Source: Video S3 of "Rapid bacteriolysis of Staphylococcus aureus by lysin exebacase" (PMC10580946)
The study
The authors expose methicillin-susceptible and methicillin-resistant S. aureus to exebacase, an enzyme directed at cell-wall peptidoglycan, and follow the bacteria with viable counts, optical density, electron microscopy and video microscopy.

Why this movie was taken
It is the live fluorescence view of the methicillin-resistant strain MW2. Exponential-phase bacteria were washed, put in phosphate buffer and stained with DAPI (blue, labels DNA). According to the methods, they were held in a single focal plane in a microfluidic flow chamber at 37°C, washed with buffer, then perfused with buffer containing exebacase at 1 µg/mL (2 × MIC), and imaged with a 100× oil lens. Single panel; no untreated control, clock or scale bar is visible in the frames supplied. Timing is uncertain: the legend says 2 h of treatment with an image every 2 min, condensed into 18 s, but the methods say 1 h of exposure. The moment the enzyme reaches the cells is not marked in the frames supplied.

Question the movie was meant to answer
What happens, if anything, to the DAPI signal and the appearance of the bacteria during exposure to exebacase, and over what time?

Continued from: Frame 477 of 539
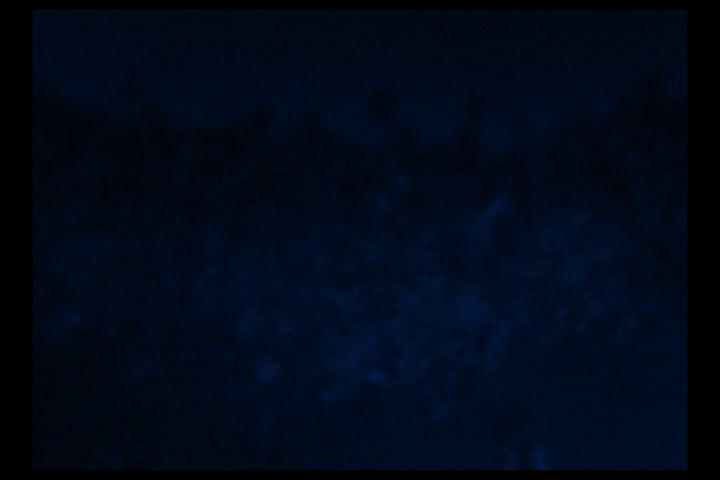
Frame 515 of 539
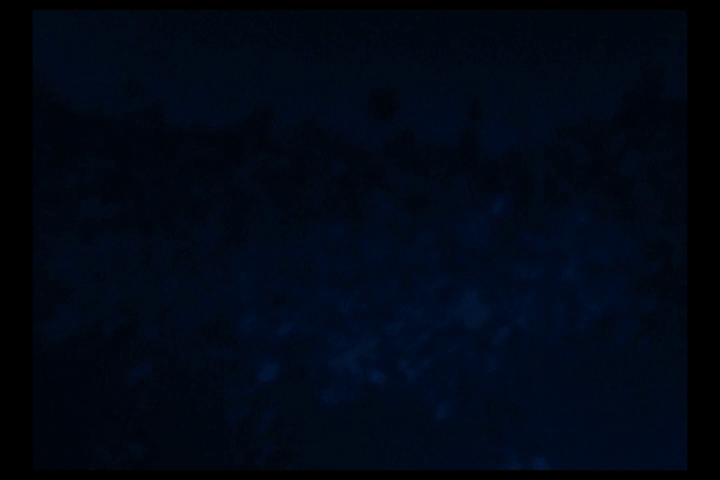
The DNA left among the MW2 remnants is now being lost too. The haze in the band's core thins gradually, first fading toward the upper core and one flank, while still faintly linking the brighter knots. A few compact knots along the lower edge keep their places and outlast the rest. They are probably tangled chromosomes snagged on wall debris, although a rare unburst coccus would look much the same at this brightness.

Unlike in the last interval, this immobile residue dims about as much as the buffer below. That pattern fits bleaching or dye loss as well as slow washout, so my earlier argument for washout over bleaching does not carry over here. DNA breakdown is also possible.

No new burst appears. The isolated ghosts above the band remain in place as dark bodies, so emptied cells there still seem to persist under exebacase rather than dissolve completely. At one image every 2 min, this took about 6 min.

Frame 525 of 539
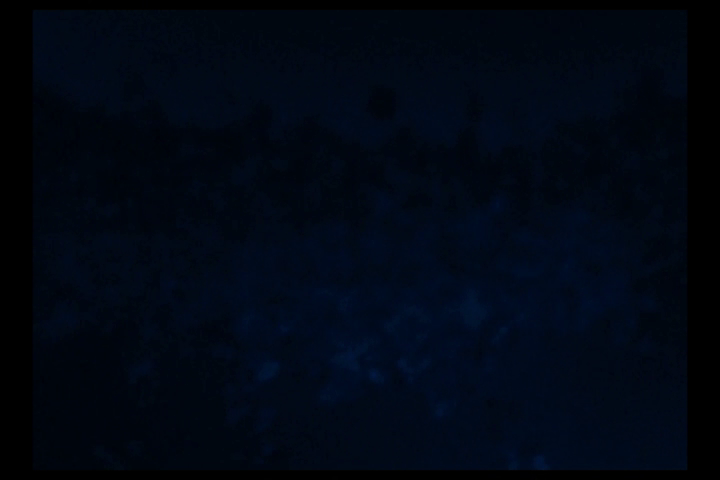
The MW2 remnants hardly change here. No further coccus bursts, the isolated ghost above the band and the emptied cells along the upper fringe keep their places, and the DAPI-stained knots along the lower edge persist in the same arrangement. What remains of the wall in those ghosts therefore still seems to resist flow and continued exebacase exposure, although a DNA stain cannot show how intact it is.

The remaining signal dims slightly in knots, haze and buffer together. Bleaching, dye loss or lower exposure would explain that more simply than DNA leaving particular sites, though slow washout could add to it. A faint haze still links the knots across the core, probably DNA snagged among wall debris. This is a single image step, about 2 min by the legend, too short to measure clearance.

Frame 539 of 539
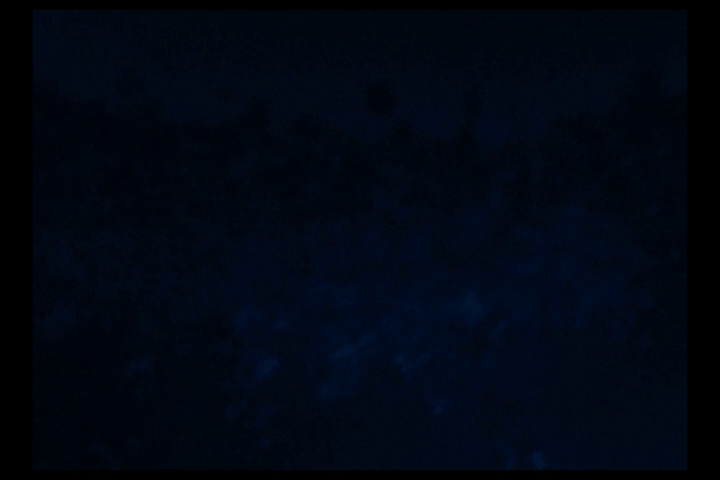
A little more DNA is leaving particular sites among the MW2 remnants. In one step, a compact DAPI-stained knot at the band's lower edge disappears and the arc-shaped patch beside it largely fades, while the neighbouring knots hold their places. Bleaching should dim neighbours alike, so flow probably tore loose a snagged chromosome, or a last coccus burst; at this brightness, video compression could also erase faint detail. This qualifies my last note, which favoured a uniform loss of signal.

The isolated ghosts above the band persist to the end, so the emptied cells there have not visibly dissolved. Across the movie, compact chromosomes became brighter clouds and haze around dark ghosts, cell by cell, mostly within about the first 45–60 min at one image every 2 min, and the DNA then faded. That fits exebacase opening the wall until turgor bursts the cell, despite methicillin resistance, but without an untreated control here, the movie alone cannot prove the enzyme caused it.

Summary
*S. aureus* MW2 cocci hold high turgor inside a cross-linked peptidoglycan wall. Exebacase cuts that finished mesh from outside, so PBP2a, which builds cross-links despite methicillin, should give little direct protection. Wall cleavage followed by osmotic lysis is the mode of action reported for such lysins [PMC10100934]. The file holds 46 distinct images, each shown for about 12 frames. At the legend's 2 min per image they span about 90 min, not 2 h. Times below use 2 min; they would stretch by a third for 2 h and shrink by a third for 1 h.

Most cells kept compact DAPI-stained DNA for the first 6 min or so (frames 1–39), but single cocci began turning into clouds by about 4 min (frame 21). By about 8 min (frame 49), coccus-sized dark bodies sat inside diffuse DNA signal. Lysis then spread cell by cell, dominating the upper margin by about 32 min (frame 197) and reaching the core and outlying clusters by about 44 min (frame 271). Few recognisably full cells remained by about 58 min (frame 345). The DNA signal then faded to faint knots by about 90 min, probably through washout and bleaching, while isolated ghosts above the band persisted.

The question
The movie answers partly. It clearly shows compact DNA signal giving way to diffuse haze around dark, cell-sized bodies (frames 21, 49, 57, 129, 271), followed by near-complete fading (539). Lysis with DNA release is the best reading. The first isolated coccus to go left a cloud with about twice its DAPI signal, which defocus would not do; dark bodies later stood where stained cocci had been; and the buffer brightened as stained cells disappeared. The signal first rises, then falls, so brightness alone cannot measure lysis.

The cause is not shown here: without an untreated control, autolysis in buffer or light damage to DAPI-loaded cells remains possible, and enzyme arrival is unmarked. The companion DAPI movie of a vancomycin-resistant strain shows the same coccus-to-cloud change, but also under exebacase and without a control. Late fading cannot measure DNA clearance either: cocci that stay compact in that companion movie dim to about half, so bleaching or dye loss matters, although its exposure may differ. The brightness jump in frames 381–391, which falls away in two steps by frame 405, was light added evenly across the field, not a change in the cells.

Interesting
1. Emptying was most advanced along the upper margin while stained cocci persisted below (frames 197, 271). Uneven enzyme delivery could set this order. I am fairly sure of the pattern, less of the cause. Reversing the flow while perfusing labelled, inactive exebacase would test it.

2. Neighbours failed at different times: in frame 271, the farthest cluster was half dark, half stained. Wall thickness or division stage might set each cell's survival time. Delay is likely, its basis a guess. Tracking single cells with wall and septum labels, plus a membrane-permeability dye, would test it.

3. Released DNA glowed about twice as strongly in total as the same DNA packed in a coccus (frames 19, 21, 39). Dye probably reaches an unfolded chromosome more freely than one behind an intact membrane. I am fairly sure of the rise, less of its size, because display processing is unknown. Repeating it on raw images with dye kept in the flow would test this.

4. Dark bodies stayed in place and looked darker than the surrounding buffer, even at frame 539. Wall remnants may exclude long DNA and stay attached despite continued exposure. I am moderately sure that remnants persist; some could be unburst cells that lost dye. Fluorescent wall labelling with phase contrast, then electron microscopy of the same cells, would tell them apart; adding DNase would test whether released DNA helps hold them together.

